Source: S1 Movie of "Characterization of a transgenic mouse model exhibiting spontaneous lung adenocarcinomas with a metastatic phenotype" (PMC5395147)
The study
The authors characterise FVB mice carrying the envelope protein of jaagsiekte sheep retrovirus (JSRV-Env) under the lung-specific SPC promoter, which develop lung tumours spontaneously. They examine tissue, gene expression and cell lines derived from tumours of mice of different ages.

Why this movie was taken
It shows Tg-3m cells, cultured from lung tumours of 3-month-old transgenic mice; a companion movie shows Tg-6m cells, from 6-month-old mice. Cells were seeded in a 6-well plate, left to adhere overnight in RPMI 1640 with EGF and FGF, then imaged by phase holographic microscopy (HoloMonitor M4). No fluorescent marker is described. Single panel, tilted 3D view; colour follows the printed scale, 0.04 µm (dark) through yellow and red to 3.74 µm (blue), probably cell thickness, though the paper does not explain it. The caption says 24 h and the methods one image every 30 min; no clock is printed, and the frame count does not match this exactly. The printed scale bar reads 261.1 µm in the first frame and 193.4 µm in the last, so the magnification of the view changes.

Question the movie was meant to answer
What shape do these cells have, and how, if at all, do shape and position change over time?

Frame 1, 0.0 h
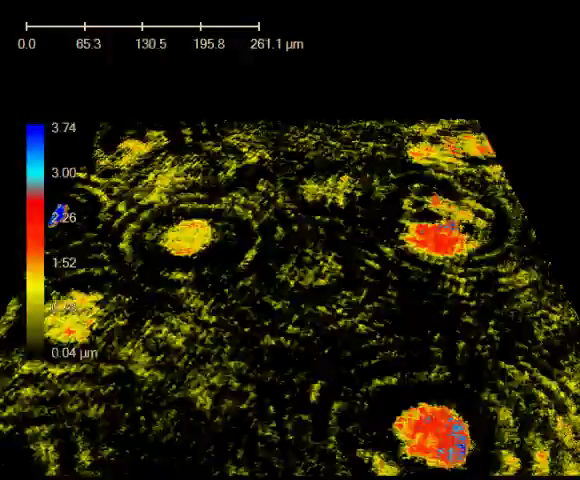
These are epithelial-type tumour cells, probably descended from alveolar type II cells, the lung's surfactant makers, in which the SPC promoter is active. In other work, JSRV-Env alone can transform cells; its cytoplasmic tail is essential, and PI3K–Akt and MAPK signalling follow, although direct binding of PI3K has not been found [PMC3185594]. EGF and FGF in the medium feed the same pathways, favouring survival, division and motility, yet Env-transformed human lung lines migrated less than their parents [PMC2922082]. On plastic, a cell grips through integrins while actin either pushes out a thin lamella or, with myosin, pulls the body in. The balance sets its shape and whether it travels, which the time course will test.

After a night of adhesion, the clearest cells have rounded or oval outlines and sit apart rather than as an epithelial sheet. Contrast comes from phase delay, so no molecule is reported. They are broad, roughly 60 µm across, but read only about 1–2.5 µm thick, so they look well spread and flat, like discs rather than domes. The two most prominent bodies read mostly about 2 µm or more, with patches above 3 µm; another oval cell reads nearer 1 µm, so cells differ in thickness or in density. No long protrusion stands out, though background noise and diffraction rings could hide thin lamellae. The irregular low material beside one thick cell may be its spread edge, a neighbour or an artefact. Such low, wide bodies make pre-division rounding unlikely, but one frame cannot tell how firmly they are attached or how healthy they are.

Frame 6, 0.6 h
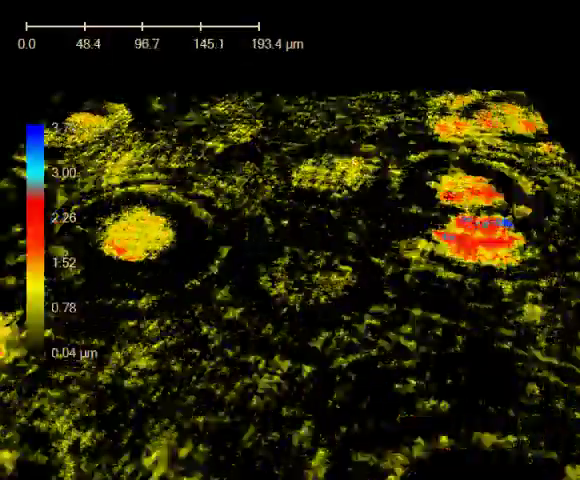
The second body beside the thick cell has probably gathered its mass into a compact form. The patchy, low material there at the start, mostly about 1 µm, now reads as a continuous oval, much of it around 1.5–2.3 µm, with a narrow gap between it and the thick cell. This favours a neighbouring cell over a spread edge. Actomyosin contraction with loosened adhesion could draw in a flat cell within half an hour, but a phase-reconstruction error corrected between frames could look the same. Division is less likely: two bodies were already there, and the thick cell has not visibly shrunk, keeping regions above 3 µm on the side facing its neighbour.

The other cells mostly hold their ground. After allowing for the closer view, the thinner oval cell keeps its size and its distance from the pair, so no migration is evident. The large cell nearest the viewer has left the view because of the zoom.

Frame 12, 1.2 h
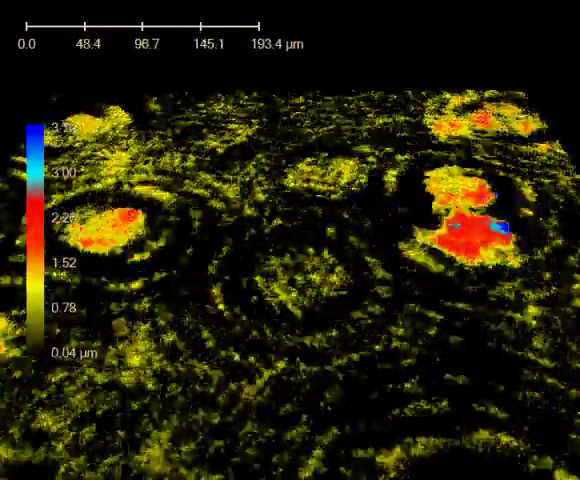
The isolated oval cell has now moved, the first clear change of position here. It shifts roughly 25–30 µm away from the pair, while the faint cell between them, the pair and the low background move by less than about 6 µm, so a shift of the whole view cannot explain it. It also broadens, its footprint growing by nearly a fifth, and gains material near 2 µm at the end facing away from the viewer. Because this appears as one step between held images, its path is unseen. Actomyosin-driven crawling is plausible, helped by new spreading, but a loosely attached cell could also slide or drift; no clear leading lamella settles it.

The pair is now joined by a short bridge, about 1–1.5 µm thick, across part of the former gap. The smaller cell has broadened and thinned on its far side, suggesting renewed spreading, while its neighbour keeps a thick body and shows a low fringe that may be a lamella or a diffraction fringe. The bridge probably marks new contact, though a link between dividing daughters remains possible.

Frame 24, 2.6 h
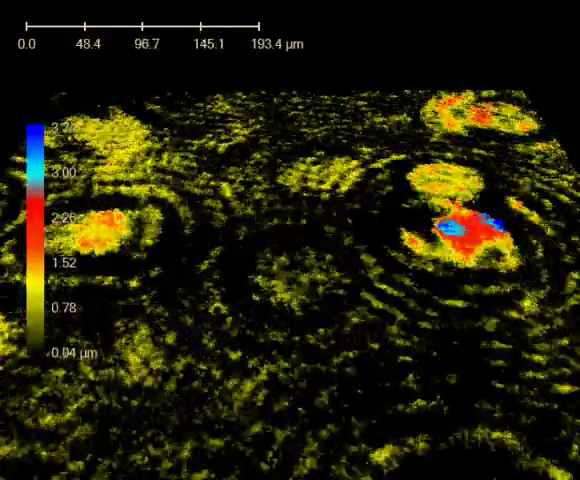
The pair stays joined while its two members change in opposite ways: the smaller thins and the other gathers mass into its core. The smaller cell loses its patches near 2 µm, shifts very roughly 20 µm, partly sideways and partly away from its partner, and ends as a smooth, thin oval, mostly about 1 µm. Its footprint does not grow as it thins, so spreading through new integrin contacts is not shown; a changed phase baseline could explain part of the loss. Its neighbour stays in place, and its area above 3 µm more than doubles. Its footprint hardly shrinks, so mass may be moving toward the centre under myosin tension, but the sharp edges of the thickest patches could also be phase errors. Low extensions remain at its base on the side away from its partner, possibly lamella or retraction remnants.

The bridge persists, narrower, while the smaller cell moves, which supports real contact over chance overlap. Such unequal partners make sister cells less likely, without excluding them.

The isolated cell makes no further large move and loses its thicker end. The faint crescent beside it follows its outline at a fixed distance, as a diffraction ring would, so it is probably not a lamella. The cell's earlier shift has not become sustained migration.

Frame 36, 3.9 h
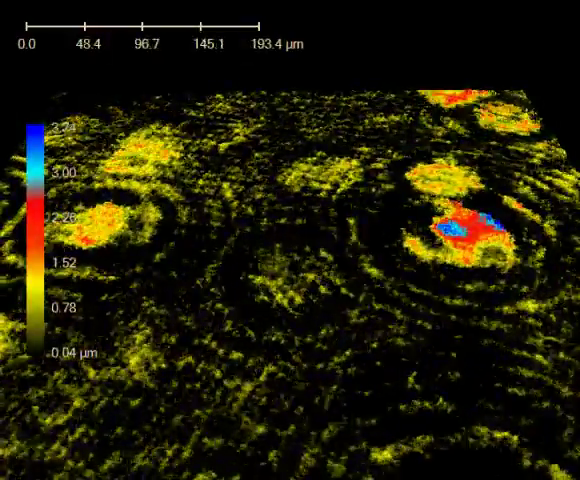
Two cells at the far side of the field, not followed so far, now show the clearest movement. Behind the isolated cell, a broad, thin cell of about 1 µm first becomes clearer and slightly thicker, with patches near 1.5 µm, then lengthens obliquely. It ends very roughly 25–30 µm closer to the field's centre, in two steps the same way, while its neighbours barely shift. This fits crawling, with actomyosin pulling in a spread body and adhesions released behind it, better than passive drift, though no leading lamella is resolved.

Behind the pair, a joined body with two thicker regions opens into two separate cells late in the interval, one partly leaving the view. Two touching cells losing a weak junction is likely; late separation of daughters is possible, but no mitotic rounding preceded it.

The pair holds position, the thick cell still above 3 µm in places and with little change in footprint, so its gathering of mass has stalled. The isolated cell mainly redistributes its thickness toward one end. Motility thus varies from cell to cell.

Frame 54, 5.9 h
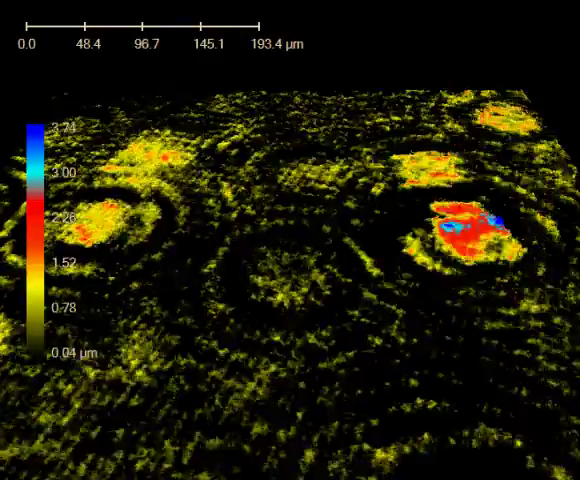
The pair has let go of each other: within one step early in the interval, the bridge disappears and a clear gap opens. The smaller cell then edges away, ending very roughly 20–25 µm from its earlier position, mostly directly away from its partner, which stays put. Traction from the smaller cell probably outpulled a weak contact, whether a cadherin junction or simple adhesion. A final cut between daughters is not excluded, but no thin thread persists.

After the break, the thick cell's areas above 3 µm shrink by about a third, and by the end material around 2–2.5 µm fills the side that faced its partner. This may mean mass being redistributed as tension falls, and argues against progressive mitotic rounding, though phase errors could contribute.

Another low cell, about 1 µm thick, reaches into view at the field edge beyond the pair for two images and has gone by the end, so it probably crawled past the border of the field. The obliquely stretched cell creeps only slightly further toward the field's centre, leaving a thin tail, so its crawling has slowed. The isolated cell holds position. Of the two cells that separated earlier, one has left the view.

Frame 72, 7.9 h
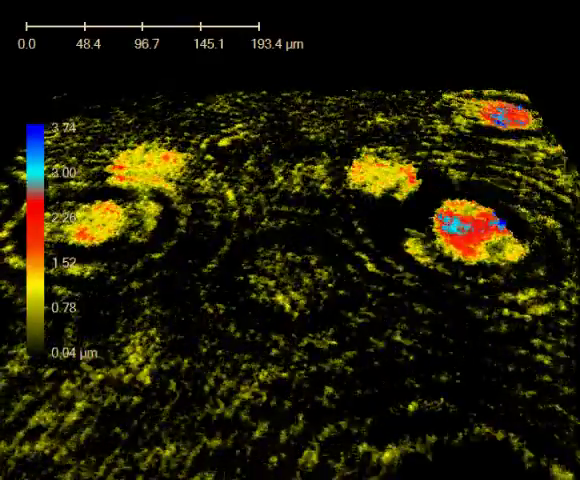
The smaller cell of the former pair is now crawling persistently, the best evidence of directed migration so far. In three steps the same way, of about 20, 17 and 13 µm, it travels very roughly 50 µm, mostly sideways relative to its former partner, which stays put, so drift of the whole view cannot explain it. Material near 2 µm gathers at its rear while most of the body stays around 1–1.5 µm, as expected if actin advances a thin front and myosin contracts the back. Contact inhibition of locomotion may have set the direction, but one cell cannot show this.

The far cell left after the earlier separation contracts sharply. Its flat body, about 1–1.5 µm, gathers in one step into a compact mass with patches above 3 µm, and the thin part left beside it is then lost or drawn in. Mitotic rounding, adhesion loss or a phase error could explain this.

The thick cell keeps its place, its footprint and areas above 3 µm. The obliquely stretched cell loses its tail and becomes a broad oval, probably by rear retraction. The isolated cell barely changes.

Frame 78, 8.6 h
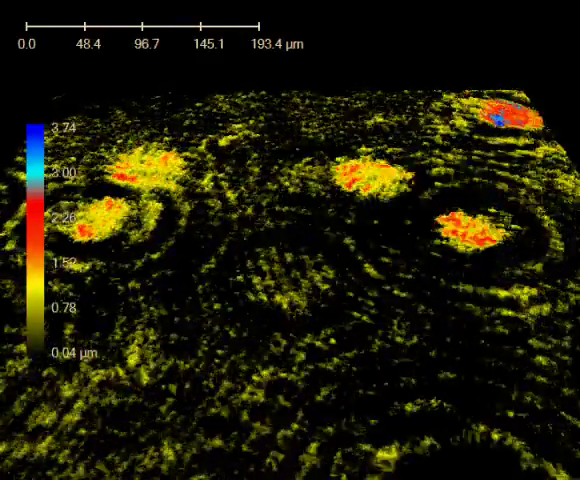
The thick cell's profile collapses in one step: its areas above 3 µm and its low extensions vanish, leaving a smaller oval mostly about 1.5–2 µm. Spreading or contraction should roughly conserve volume, yet the footprint halves and the phase volume falls by about two-thirds. Either a phase error has been corrected, which would fit the sharp-edged thick patches, or material has been lost abruptly, by fragmentation or detachment of an overlying body; no released piece is visible, and this step alone cannot decide. If it was a phase error, the cell's earlier thickening and thinning say little about contraction.

The smaller former partner keeps crawling away, its front advancing very roughly 10–15 µm and its rear about as far or slightly less. Its thicker material now lies toward the front, probably because the nucleus and cell body moved forward, which weakens the earlier picture of a thin front and contracted rear.

The compact far cell widens toward the field edge as its areas above 3 µm shrink, suggesting partial respreading rather than continued mitotic rounding. The isolated and obliquely stretched cells barely change.

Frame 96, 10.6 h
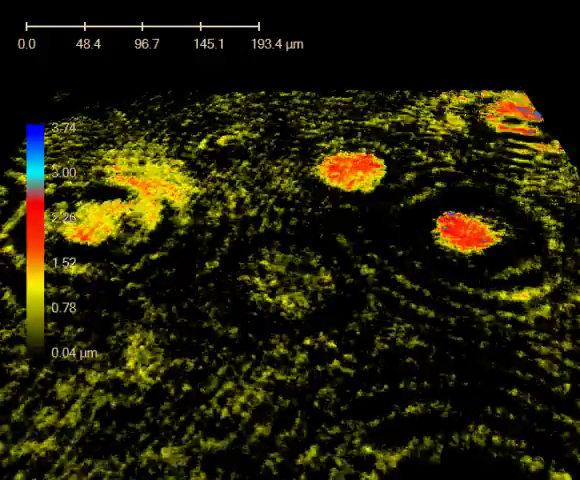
The crawling cell goes on advancing at an even pace while its phase thickness rises. Over three steps its front gains very roughly 20 µm and its rear follows by about as much, so it is translating rather than shortening; its footprint grows slightly, and its outline widens away from the viewer. Most of it nevertheless rises from about 1–1.5 µm to near 2 µm, and its phase volume by nearly half. Rear contraction or mitotic rounding should thicken a cell by shrinking its footprint, so neither explains this well.

Its former partner stays put and gains a similar share of phase volume over the same period, again without losing footprint. Growth would be too slow, so a shared local rise in the phase baseline probably inflates both cells.

The isolated and obliquely stretched cells appear joined late, by material around 1–1.5 µm, as the stretched cell moves very roughly 25 µm toward the viewer and into the bright diffraction ring that surrounds its neighbour. New contact is possible, but the cell's edge adding to that ring would look the same.

The far cell extends partly out of view, so its internal gap is hard to interpret.

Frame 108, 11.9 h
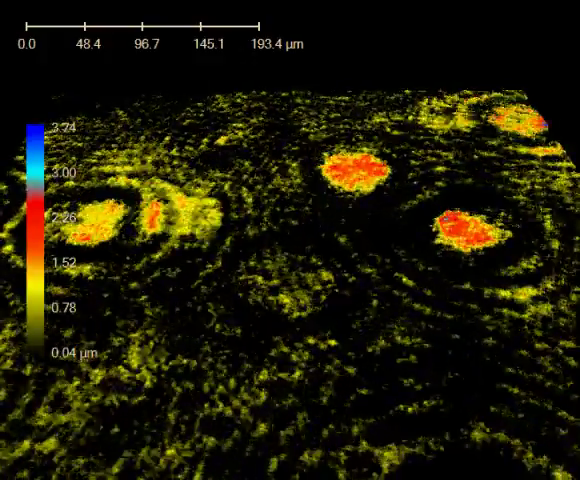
The stretched cell is now crawling past the isolated cell. Its centre travels very roughly 65 µm toward the viewer and the field's centre, most of it in one step of over 50 µm early in the interval, and the place it occupied behind the isolated cell empties. The isolated cell moves only a few micrometres, so this is real migration and the largest single move so far. The cell goes round its neighbour rather than stopping at it, so their brief apparent contact left no lasting junction, if it was contact at all.

Its front, on the side away from the neighbour, is a thin area near 1 µm, as an actin-driven lamella would be. The narrow ridge near 2 µm facing the neighbour should not be read as a contracted rear: it lies on the neighbour's bright diffraction ring, and the gap beside it on the dark one, so the ring probably adds to and carves the cell's signal.

The crawling former partner of the pair barely moves, so its run has paused without clear mitotic rounding. Its old partner stops thickening, which favours a fluctuating phase baseline over growth. The far cell loses its internal gap and most of its thickest areas, consistent with respreading or a corrected phase error.

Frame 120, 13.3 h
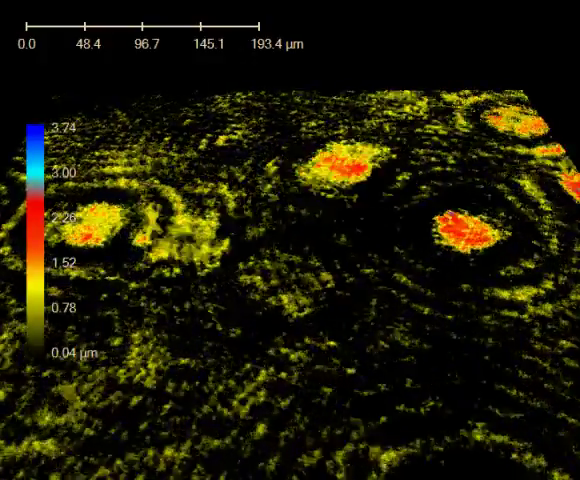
The crawling cell ends its pause by moving again. It holds its compact shape until the last step, then stretches obliquely and shifts very roughly 20 µm, mainly away from the viewer and from its former partner, with front and rear edges both moving. Thin margins near 1 µm now flank a core around 2 µm, as expected if actin pushes out lamellae before the cell body follows. Its footprint stays broad, so nothing suggests mitotic rounding.

The stretched cell keeps going too, its centre moving very roughly 40 µm toward the viewer in two steps as it flattens. Its leading edge becomes angular, then ragged. The ridge near 2 µm breaks up as the cell moves off its neighbour's diffraction ring, leaving a faint arc there, which supports the ridge as overlap rather than a contracted rear or a separate rounded body.

Another thick body moves into view at the field edge beyond the former partner, probably a migrating cell of unknown origin. The former partner and isolated cell hold position, so these movements are cell-specific.

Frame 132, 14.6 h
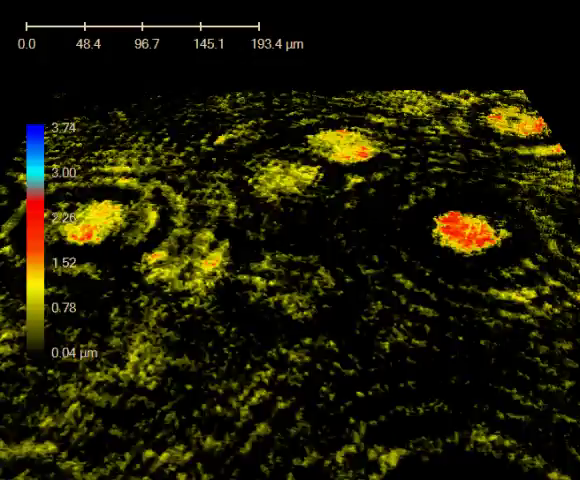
The crawling cell makes a large step and leaves a thin trailing part behind, which looks like a division but probably is not one. In one step early in the interval its body moves very roughly 35 µm farther from the viewer, and a lower patch appears on the side it came from, with a small spot near 2 µm between them. By the end the spot is gone and a gap separates an oval of about 1–1.5 µm from one nearer 1 µm. Together the two bodies first hold almost exactly the phase volume of the cell before the step, so mass was shared between them. But the cell was broad and only about 2 µm thick beforehand, with no rounding, and the two parts are already unequal, the trailing one losing phase volume. A stretched cell whose rear was slow to release its adhesions would look like this, the gap being cytoplasm too thin to see. Division into unequal daughters, or a faint cell that lay near this place earlier and is now uncovered, remain possible; chromosomes and furrow are unseen.

The stretched cell continues toward the viewer by very roughly 50 µm, losing its far side and gathering material on opposite sides, consistent with crawling. The edge body leaves view, while the former partner and isolated cell hold position.

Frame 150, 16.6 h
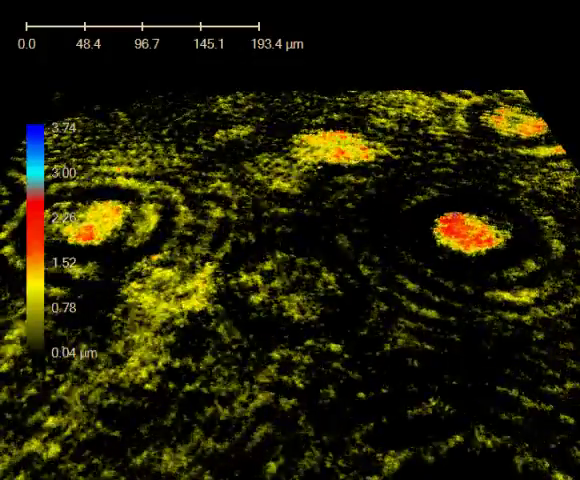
The crawling cell recovers its mass in one body. In the first step the thin trailing patch fades from a smooth oval near 1 µm to barely above background, and it does not recover. Over the same interval the leading body's phase volume climbs by about half, back to its level before the split, and its footprint grows by over 40%, lengthening very roughly 10–15 µm at its end away from the old partner. Rear cytoplasm drawn back into one cell explains both changes, probably as trailing adhesions gave way to myosin tension. Daughters usually respread similarly, so this speaks against division; sisters rejoining after failed cytokinesis, or a phase-baseline change, would also fit.

The stretched cell moves very roughly 35 µm further toward the viewer and spreads, its two patches near 2 µm dispersing into a ragged area near 1 µm that is about half as large again. Actin-driven spreading with relaxed contraction is likely, though its outer limit merges with low background material.

The former partner and isolated cell hold position, and the far cell only redistributes its thickness.

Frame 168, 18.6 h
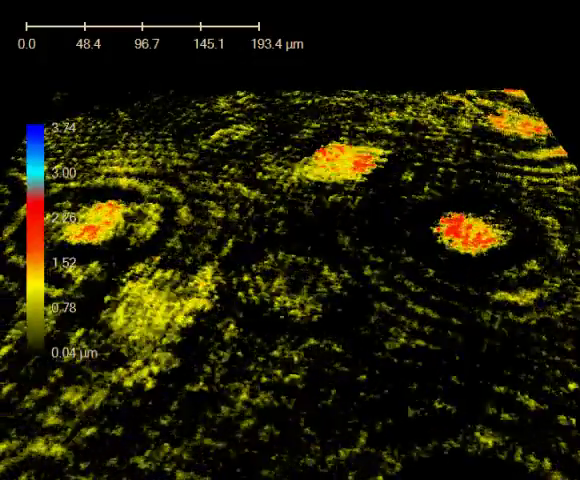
The crawling cell now sets off toward the viewer, reversing its last move. At about 17.3 h its phase volume reaches its level of before 13 h, and more of it reads near 2 µm. It then moves in steps near 18.0 and 18.6 h, ending very roughly 30–35 µm closer to the viewer. Rear release under myosin tension followed by actin-driven advance would fit; its immobile neighbours argue against drift of the view. The earlier lengthening away from the old partner thus looks like a transient protrusion, not the start of a run.

The faint trailing patch stays put, barely above background, and a thin margin of the cell extends beside it. It shows no sign of respreading, so nothing marks it as a living daughter.

The stretched cell advances only very roughly 15 µm toward the viewer, and its footprint grows by about a quarter, becoming a broader sheet near 1 µm. Continued lamellar spreading on new adhesions is likely, though its margin still blends with background.

The isolated cell and former partner hold position; the far cell's thinner centre becomes less distinct.

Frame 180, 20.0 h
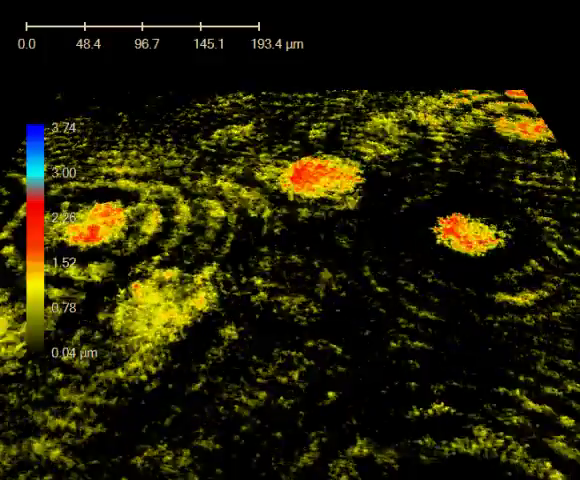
The crawling cell, the mobile one between the isolated cell and its former partner, keeps going, so its earlier steps have become a run. It moves in two steps of about 30 and 10 µm, toward the viewer and away from the former partner, very roughly 40 µm in all. Its thin margin at 18.6 h lay on the side it then advanced into, and that side now holds most of its material near 2 µm, with a thinner rear. This fits a lamella advancing first, with actomyosin then bringing the cell body forward. Its neighbours barely move, so drift of the view is unlikely.

The stretched cell stays where it is, its margins within a few micrometres of their earlier limits, while small patches near 1.5 µm reappear. Crawling cell and isolated cell also gain about a quarter of their phase volume in the last step, whereas the former partner loses a fifth. Such opposite, simultaneous shifts suggest an uneven phase baseline rather than contraction.

The thin trailing patch left at 14.0 h is now lost in background. The isolated cell and former partner stay put.

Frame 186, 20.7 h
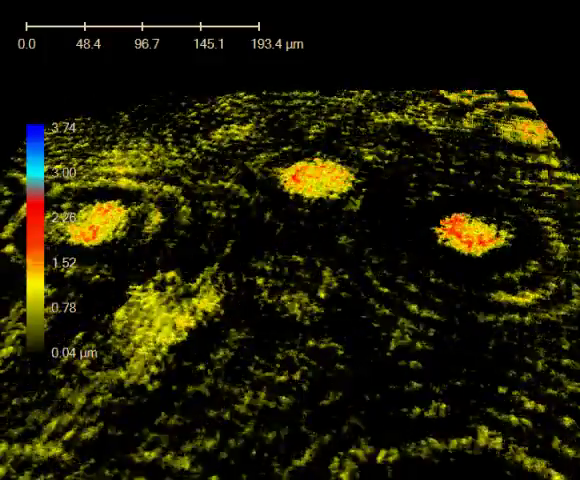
The crawling cell's run has probably stalled. In the interval's single visible step, its leading edge barely moves while its rear draws in very roughly 10 µm, consistent with late release of rear adhesions. However, most of it falls from near 2 µm to around 1.5 µm as its footprint shrinks, and its phase volume drops by about a third, whereas contraction at constant volume should thicken it. The isolated cell loses about a fifth in the same step and its rings fade with the low background, so a shifted phase baseline probably explains much of the thinning. The former partner stays put and keeps its thickness, so the shift is uneven across the field.

The stretched cell also loses about a third of its phase volume, along with its small patches near 1.5 µm, in this step. Its place hardly changes, and although its corner toward the field's centre looks more angular, its faint edge was clipped by the same baseline change. Neither spreading nor contraction can be read from it here.

The isolated cell holds position.

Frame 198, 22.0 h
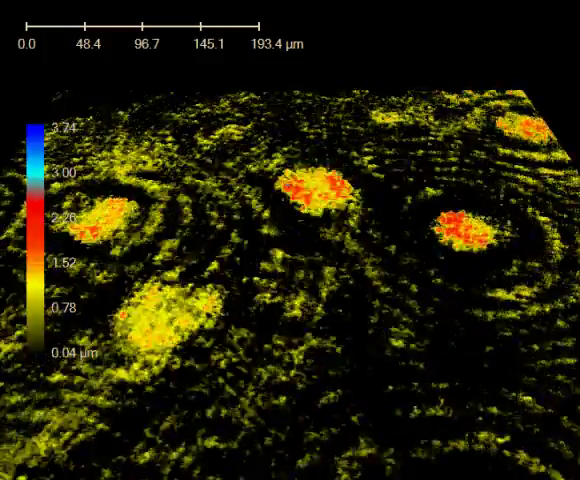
The stretched cell keeps its place while its outline becomes clearer and rounder. Its sheet fills in around 1 µm with small patches near 1.5 µm, and by the end its pointed corner and viewer-facing tail stand out less. Yet its centre moves by only a few micrometres, its outer limits are unchanged and its measured footprint grows. Actomyosin tension pulling in the margins would raise thickness by shrinking the footprint, so contraction is not shown; recovery of the phase baseline after 20.7 h explains much of the change.

The crawling cell returns to about 2 µm within one step, without a loss of footprint, which supports a phase-baseline error as the cause of its earlier thinning. It then moves very roughly 15 µm toward the viewer in the last step, and its centre drops to about 1–1.5 µm between thicker ends. Its run has probably resumed after a pause, although the central thinning could again be phase error.

The former partner stays put but draws in its thin outer end by very roughly 5–10 µm, while the isolated cell lengthens slightly toward the far side. The far cell becomes a clearer compact oval. These differing responses suggest local adhesion and tension changes rather than drift.

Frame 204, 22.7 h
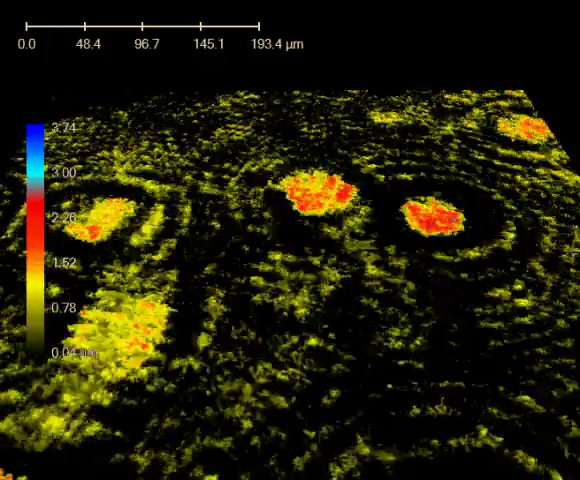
The former partner leaves its place for the first time. In one step at 22.7 h it shifts very roughly 30 µm toward the crawling cell, cutting the gap between them from about 65 to 40 µm, and becomes a compact body mostly at 2–2.5 µm. Having drawn in its outer end at 22.0 h, it probably released that rear and was pulled forward by actomyosin, although sliding after loss of adhesion would look similar because no lamella is resolved. Its diffraction ring moves with it, supporting real displacement.

The stretched cell moves in the same step, very roughly 35–40 µm, mainly away from the field's centre. Its retreating edge is now straight, with patches near or above 2 µm, while the opposite side spreads near 1 µm toward the viewer, suggesting a contracted rear and thin front.

The isolated and far cells stay put, excluding drift of the whole view. The crawling cell advances less than 10 µm and its centre partly refills toward 2 µm, so the resumed run suggested at 22.0 h has slowed.

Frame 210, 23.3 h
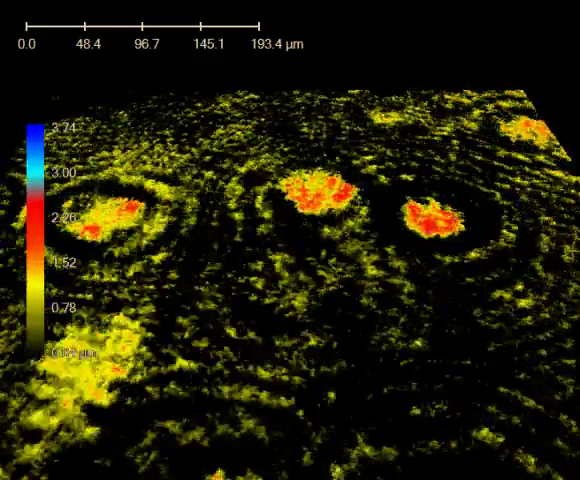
The stretched cell keeps crawling away from the isolated cell, so its move at 22.7 h was the start of a short run. In one step late in the interval it shifts very roughly 30 µm, more toward the viewer than outward, and its trailing side breaks from a straight edge into an irregular one. Its patches near 2 µm shrink to small remnants, while material near 1 µm fills the side it advances into. Probably actomyosin pulled in the rear and then relaxed as the body followed the lamella, although the front merges with low background.

The former partner stays where it landed, without closing its gap to the crawling cell, so its jump has not become sustained migration. Both cells keep their shape and most of their thickness, which rules out drift of the view.

The isolated cell lengthens slightly toward the field's centre and now carries material near 2 µm at both ends, perhaps through weak spreading. The fringe beside it changes at the same time, so phase error could contribute. The far cell thins mildly.

